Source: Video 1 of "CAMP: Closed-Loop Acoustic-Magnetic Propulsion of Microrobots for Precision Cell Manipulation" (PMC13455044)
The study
The authors drive cup-shaped silica microrobots, 4 µm in diameter, with ultrasound and steer them with magnetic fields. Each microrobot holds an air bubble that oscillates in the acoustic field and creates propulsive flow; a thin nickel layer lets external coils tilt and steer it. They test manual and automated control, and use around living mammalian cells.

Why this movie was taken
It belongs to the cell manipulation tests, in which microrobots are mixed with Chinese Hamster Ovary (CHO) cells (about 15 µm) in culture medium on a glass slide with a transducer attached, on an inverted microscope. The cells were detached from their flask with trypsin. The image is plain transmitted light, with no fluorescent marker. A title card opens the file: "Transporting a Cho Cell with an Acoustic Microrobot". Single panel; no clock or scale bar is seen in the frames checked. Camera rate was about 24 frames per second; playback speed is not stated. It is unsure whether the file also includes a second test on a cell cluster.

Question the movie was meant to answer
How do a steered microrobot and a CHO cell behave when they are brought together?

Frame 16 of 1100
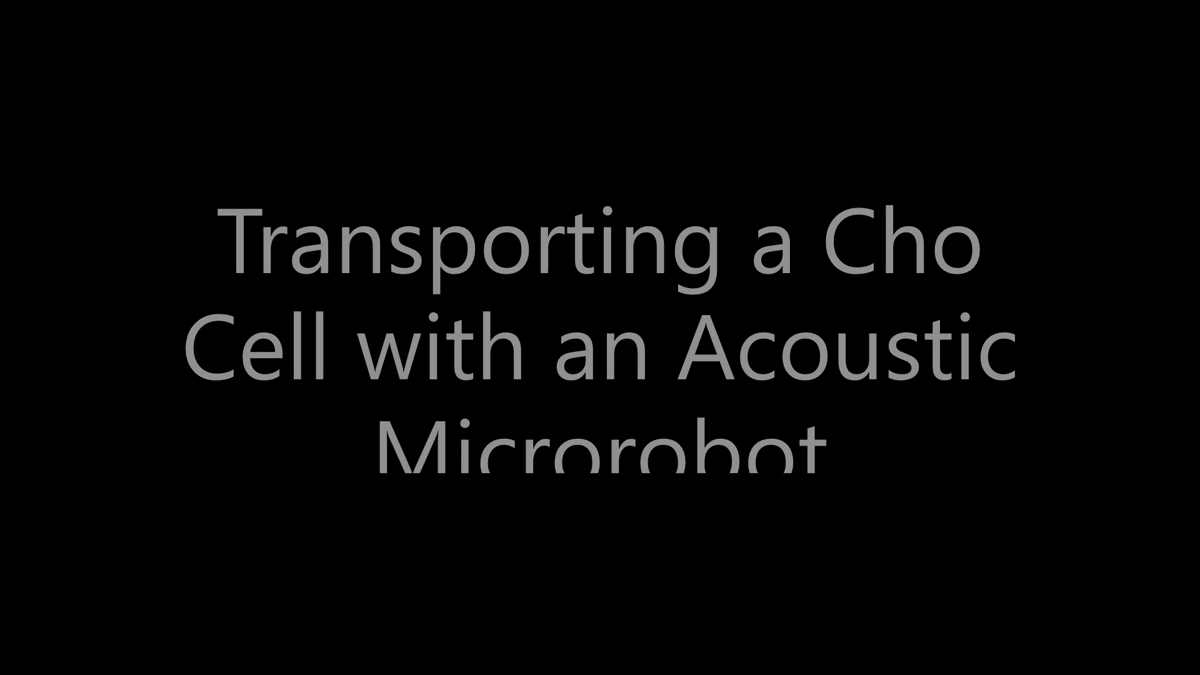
CHO cells, an epithelial-like line from hamster ovary, normally spread on a surface through integrin adhesions anchored to actin. Trypsin cuts the proteins that hold them down, so cortical actomyosin tension and membrane should round each cell into a sphere of about 15 µm, resting near the glass with little or no anchorage. Such a cell cannot swim and, before it re-attaches, should yield to small forces.

Its partner is a silica cup 4 µm across, roughly a quarter of the cell's diameter and so only about 2% of its volume. Ultrasound makes the trapped bubble pulsate and stream fluid, which drives the cup, while magnetic torque on the nickel layer sets its heading. At this scale viscosity dominates inertia, so a pushed cell should stop almost as soon as the push does.

The experiment asks whether contact, streaming or acoustic attraction can move so large a load, and whether the cell slides, rolls, sticks or deforms. Serum proteins and leftover adhesions could resist transport; membrane stickiness could help it.

No cell or microrobot is visible yet: the frame holds only the title, which announces transport of a CHO cell. The cells' shape, attachment and condition therefore remain unknown, and transport is still a claim to be tested.

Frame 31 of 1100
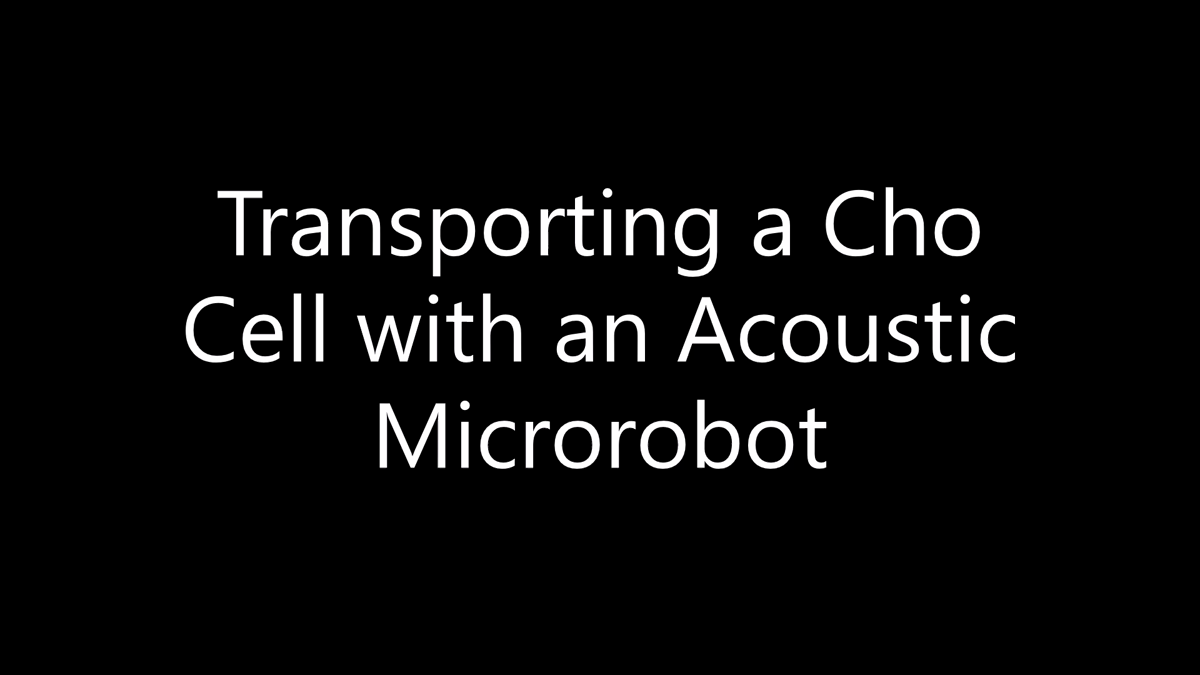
No CHO cell or microrobot has come into view yet, since the title card still fills the frame, so this interval tells us nothing about how either one behaves. The title promises transport of a single cell, and one test will separate real transport from its look-alikes. A cell carried by the microrobot should move only while the robot touches it or sits very close, turn when the robot turns, and leave neighbouring cells where they are. If ultrasound-driven bulk streaming or drift were moving the cell instead, nearby cells and debris would travel along with it. A cell that has begun to re-attach through its integrins would probably stretch or pivot about a fixed point rather than travel freely.

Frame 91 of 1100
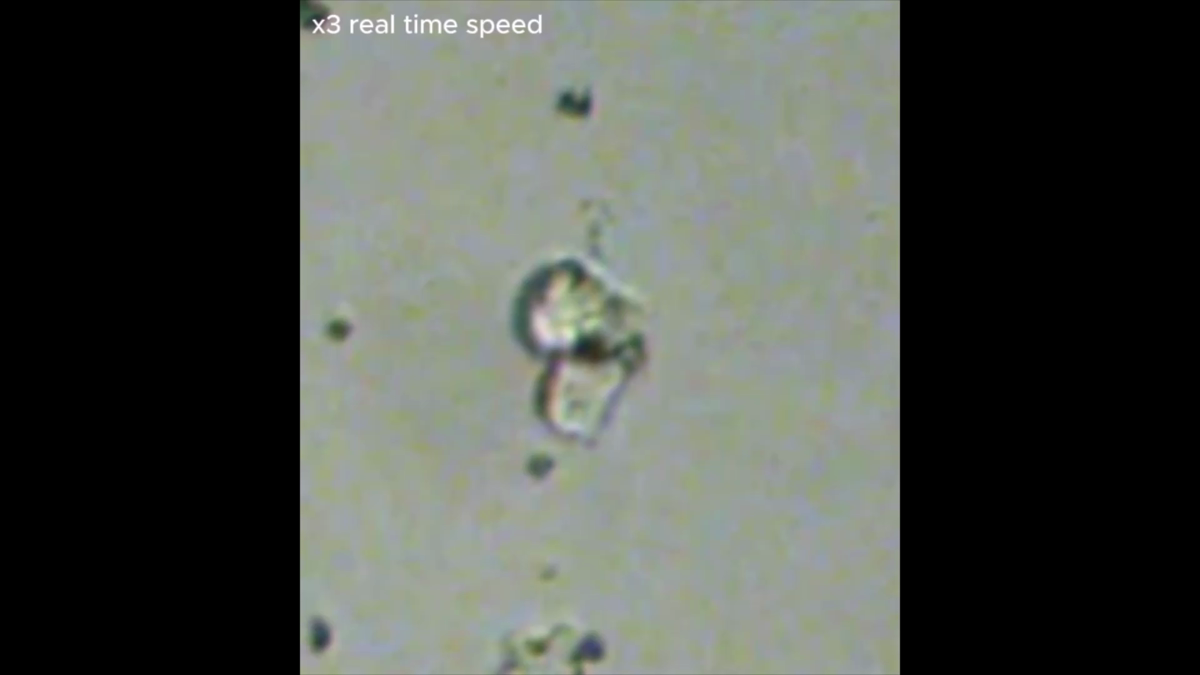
The CHO material is now visible, and it does not look like a single free sphere. Two bright, refractile bodies sit pressed together, the larger smoothly rounded on one side, the smaller tapering with straight edges. They may be two cells still joined after incomplete trypsin digestion, or one cell with a large bleb or damaged lobe; without a nuclear or membrane marker I cannot tell. This corrects my expectation of a clean, round cell: the angular outlines suggest uneven cortical tension, residual adhesion, or poor condition.

Small dark bodies about a quarter of the larger cell's width are scattered around, a size that fits the microrobots, whose bubble and nickel would block or scatter light. Dark material also lies in the cleft between the two bodies, perhaps a microrobot already lodged there, or just the shadow of their boundary. Playback is three times real speed. Transport cannot yet be judged, but the scattered particles offer references for detecting drift.

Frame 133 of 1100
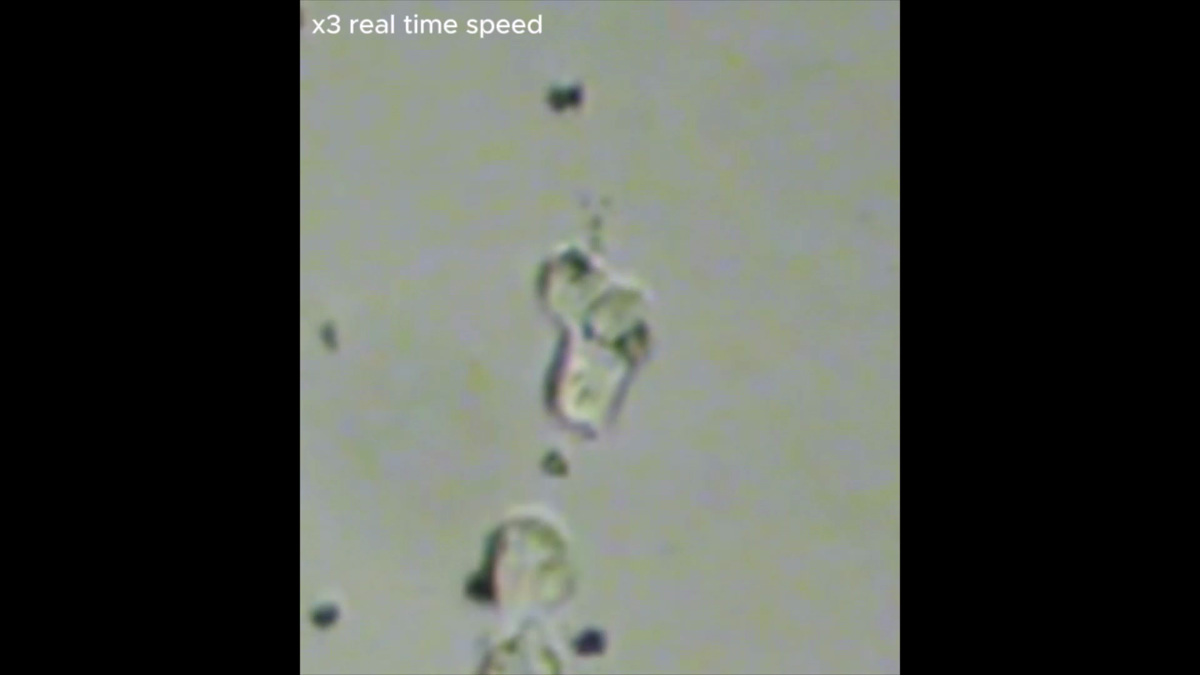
The round CHO cell is being carried by a microrobot stuck to its surface, passing the main test for real transport. It leaves the angular bodies, travels sideways, then doubles back and ends beside a second cell group, always with one dark body attached. The group it left and most scattered particles hold their places, arguing against bulk streaming. This corrects my earlier reading: the round body was a separate, loosely held cell overlapping a fixed cluster, not a bleb or lobe of it.

The robot often sits at the leading edge, so it probably pulls rather than pushes, which needs adhesion or acoustic attraction; membrane glycoproteins or serum proteins could help it stick. The load shows in the cell's shape: on the sideways run the cell is drawn into a teardrop pointing at the robot, then rounds up within about a quarter of a second of real time as the robot swings underneath. Such fast recovery fits an elastic cortex under tension, though a tumbling, uneven cell could add to the change. The robot also appears over the cell's face, then at other edges, so either the cell rolls with it or it slides around the membrane. The stationary group may be re-anchored, or simply unpulled.

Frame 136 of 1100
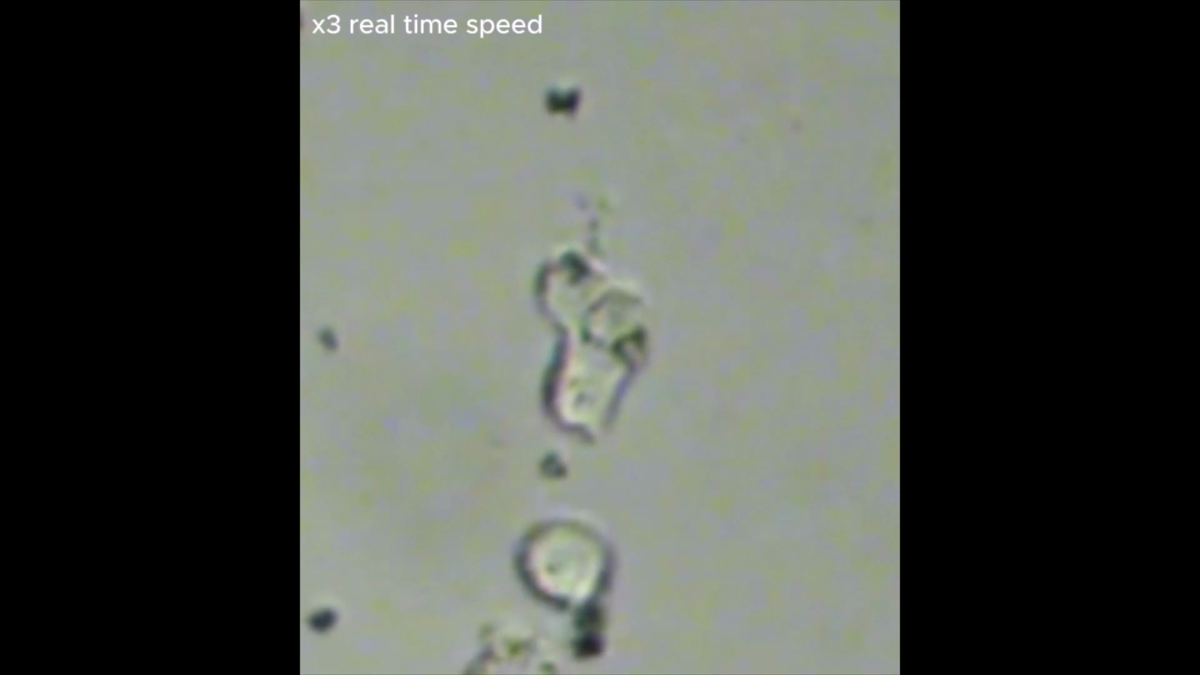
The microrobot swings around the underside of the round CHO cell and takes it along, so the attachment holds through a sharp change of heading. The robot goes from one flank to the opposite lower side, roughly a cell diameter, while the cell's centre shifts only about a third to a half of that, within well under a second. The robot again ends on the side toward which the cell moved, supporting pulling. Such unequal travel fits rolling of the cell or slipping of the contact around its membrane; without a surface mark I cannot separate them.

The cell's tapered end, which seemed to touch the lower group, gives way to a clear gap and a rounder outline. Probably a weak contact parted and cortical tension recoiled, though tumbling or a height change could look similar. The lower group and other particles stay put, so the force remains local. The robot now abuts a second dark body; whether they bind is not yet shown.

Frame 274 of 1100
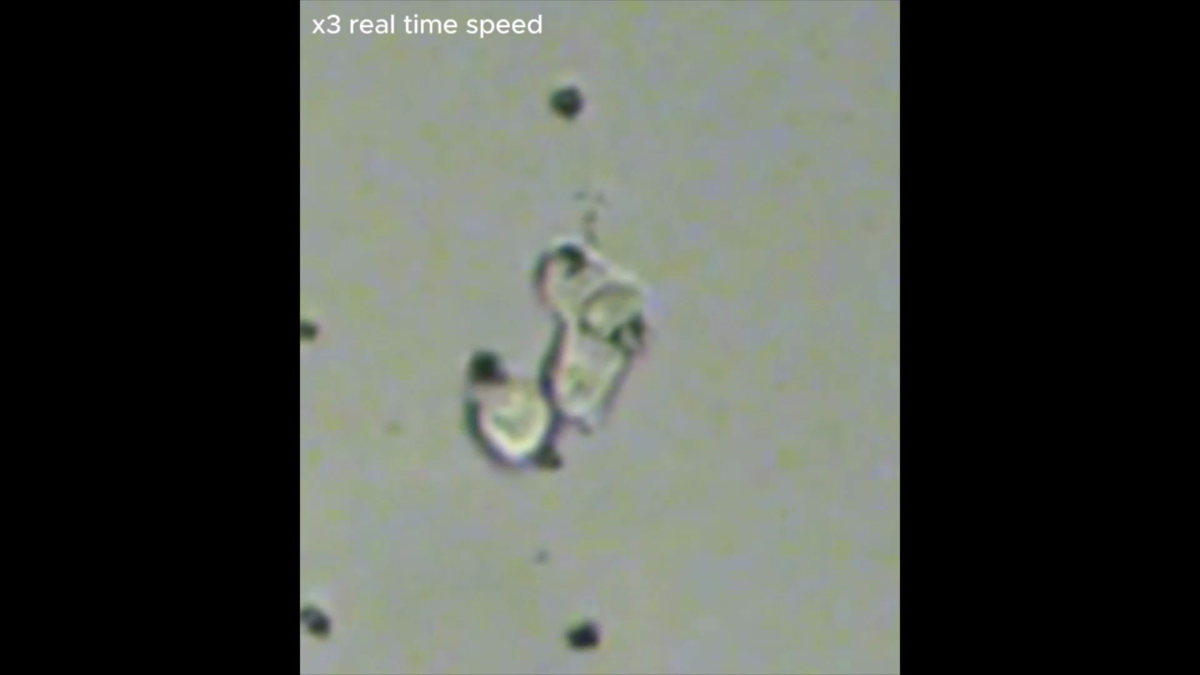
The microrobot hauls the CHO cell up to the fixed cluster and holds it at the cluster's lower end for roughly 8 s of real time. It then tows the cell off to the side, reverses several times, and brings it back to the cluster's lower end and along its flank, where it now lies. The cell leaves the first contact without dragging the cluster, so that contact is weak. Trypsin may have trimmed adhesion proteins, and in other cells junctions usually take minutes to strengthen. The robot's own grip survives: when it leads away from the cluster, the cell tapers toward it, as expected if a membrane–cortex contact is pulled. The rounder outline afterwards suggests elastic recovery.

The dark patch that appears in the cell, and now shows at its lower edge, is a stationary particle near the glass. The cell passes over it without carrying it, so not every contact binds. The second dark body also stays behind.

The changing granules and smaller, brighter outline fit rolling or a height change. I earlier suggested the lower cell group might be anchored, but it drifts out of view while nearby particles barely move, so it is loose.

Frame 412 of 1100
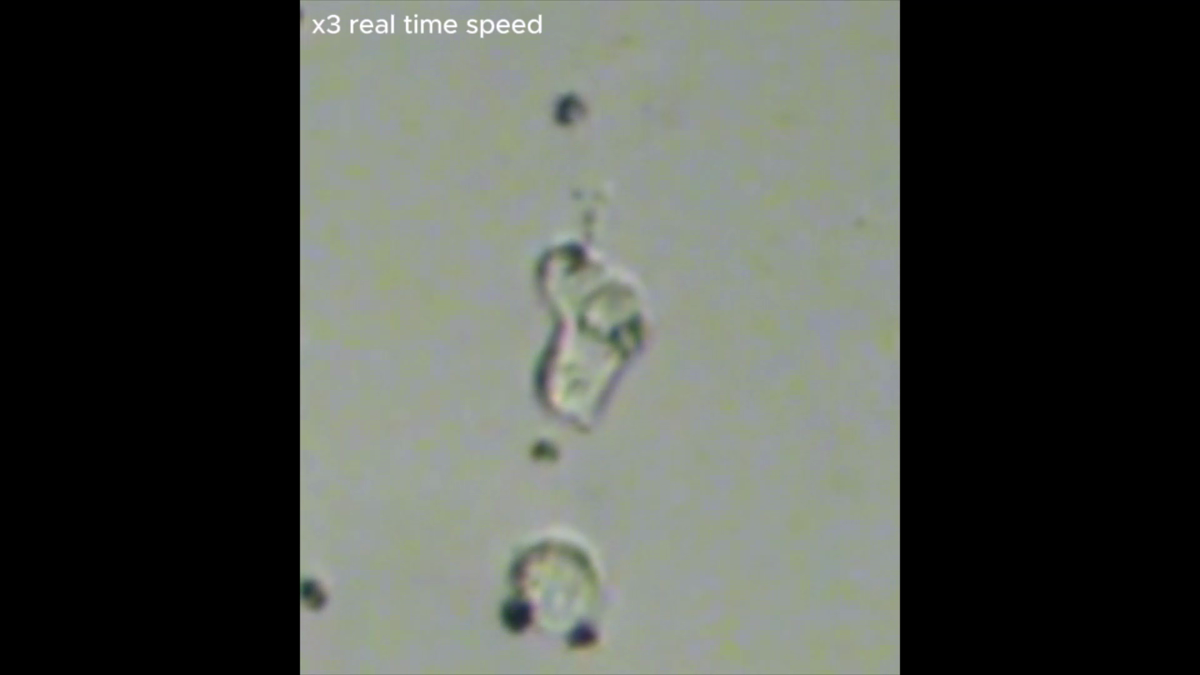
The microrobot keeps its hold on the CHO cell, towing it away from the cluster, through more reversals and almost out of the field before bringing it back, over about 17 s of real time. The robot sits on the lower side after the first downward run, then on the upper side before a later ascent, which again fits pulling.

The most telling moment comes in the first half, when the robot stands about half its own diameter off the cell for roughly a second of real time, apparently joined by a thin pale neck, and the cell still stays with it. A similar pale taper toward the robot shows shortly before. In other cells, adhering beads can draw out tethers when membrane separates from the actin cortex, so membrane adhesion is likely here. That weakens acoustic attraction as the sole explanation, though resolution cannot prove a tether. The neck is gone by now, and the cell is round with the robot against its lower flank, so no lasting deformation shows.

The dark body at the cell's other lower edge is a stationary particle it has met, not a second carrier. The cluster stays put, leaving the force local.

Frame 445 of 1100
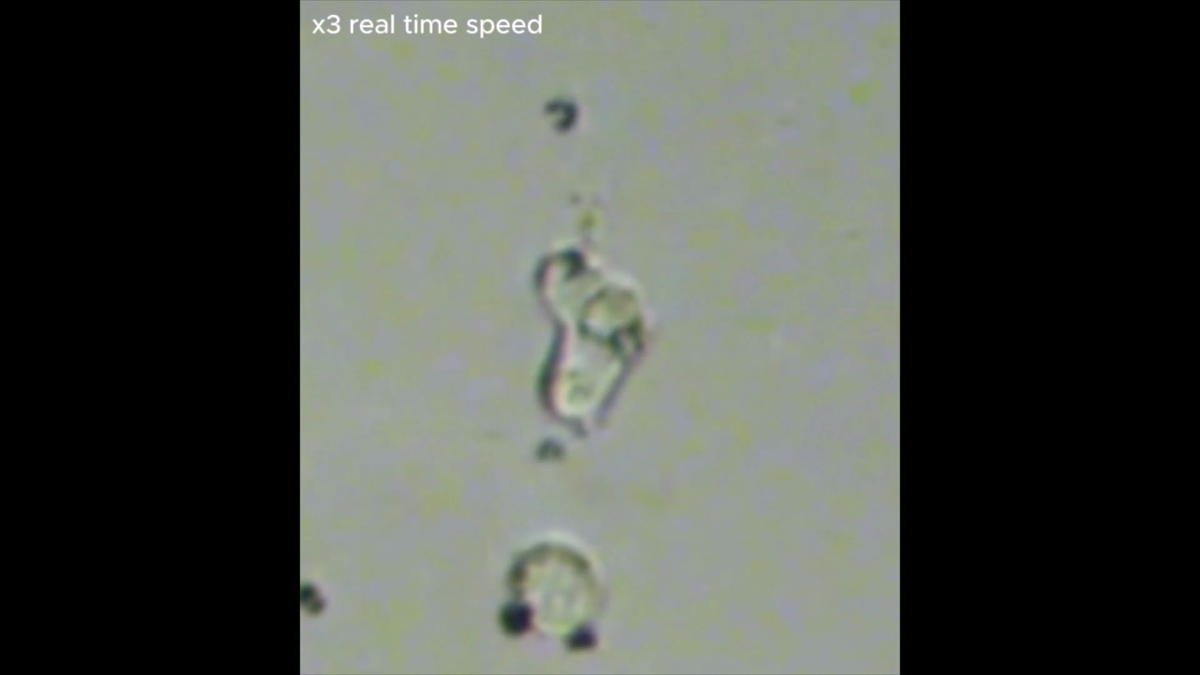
The CHO cell is parked: for about 4 s of real time it neither travels nor rolls, its outline and granules keep their arrangement, and the microrobot stays against its lower flank. With viscosity in control, a cell should stop when net drive stops, so propulsion is probably off or balanced. Resistance from the second dark body at its other lower edge, or weak contact with the glass, could also help hold it. The lack of visible recoil or spreading suggests that little elastic strain remains in the cortex, and this pause is too short to judge re-attachment.

The free bodies near the cluster do change. The one above it, already C-shaped as the pause begins, swings its opening back and forth, turning by about a quarter-turn or more within half a second of real time; the one below also changes profile. The C shape supports these being idle silica cups. Brownian rotation should turn a 4 µm body by only some ten degrees in that time, so the steering field is probably still being moved while the cell sits still. The cups stay roughly in place, so there is still no sign of bulk flow.

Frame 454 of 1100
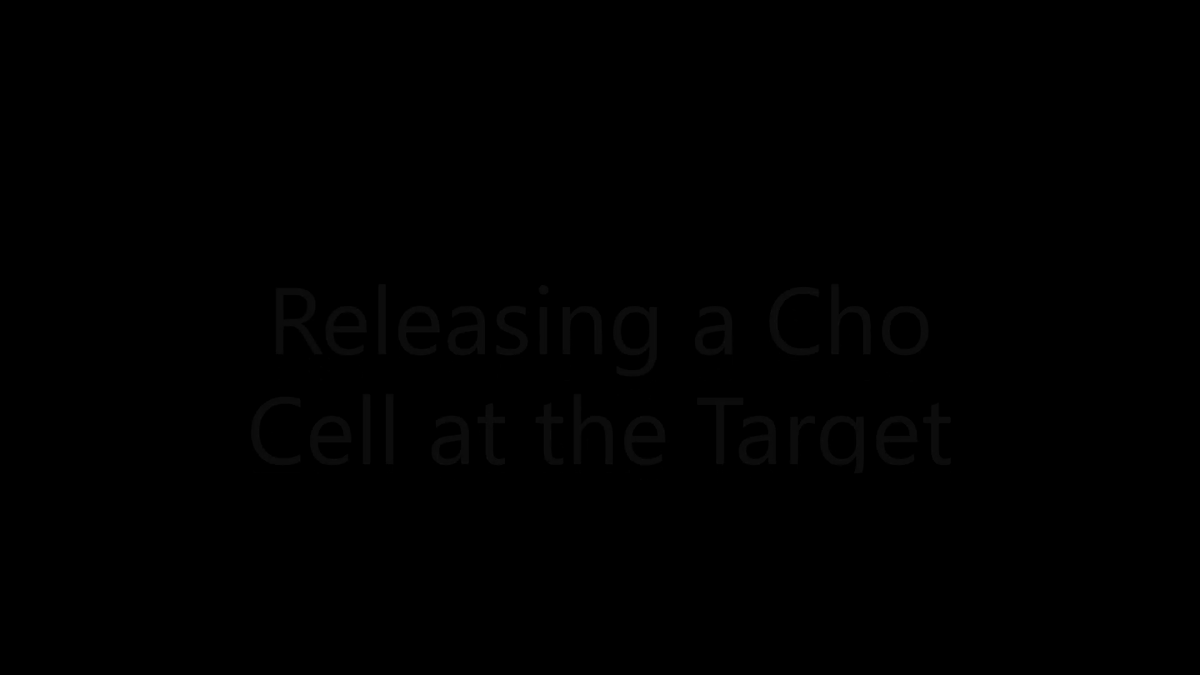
The CHO cell was still in contact with its microrobot when the transport clip ended, so nothing so far shows that the cell can be let go. A title card now announces release of a CHO cell at a target, and it does not say whether this will be the same cell.

Release is the harder biological test. If membrane adhesion makes the grip, as the pale neck suggested, switching off the ultrasound should stop the cell but leave the robot stuck; the robot would have to peel away by pulling or turning, perhaps drawing out a tether that then breaks. If acoustic attraction or streaming does most of the holding, the two should part easily once the drive drops or the robot reverses. Longer contact often strengthens adhesion in other cells, so release may get harder with time. A clean release needs a visible gap, with the robot leaving and the cell staying behind, round and without new blebs.

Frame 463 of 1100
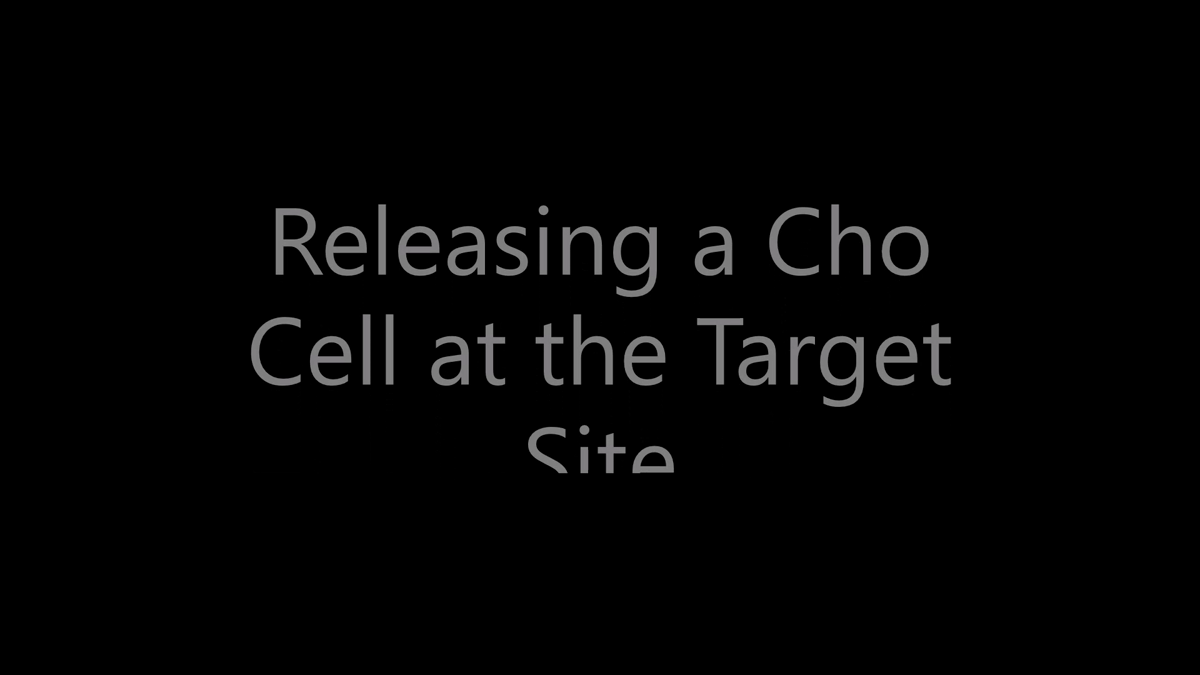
No CHO cell or microrobot is in view, because the second title card still fills the frame, so whether the robot's grip on a cell can be broken remains untested. The title now reads in full as release at a "target site", which adds a second requirement to separation: the cell must stay where it is left.

A rounded, trypsin-treated cell probably has too few integrin contacts to anchor quickly, but it may not need them. A sphere of about 15 µm in watery medium should diffuse only about a micrometre in ten seconds, so viscosity and its weight on the glass could hold it in still fluid. The larger risk is the departing robot, whose streaming or lingering membrane attachment could drag the cell off the site. Movement of the cell as the robot backs away would reveal that coupling.

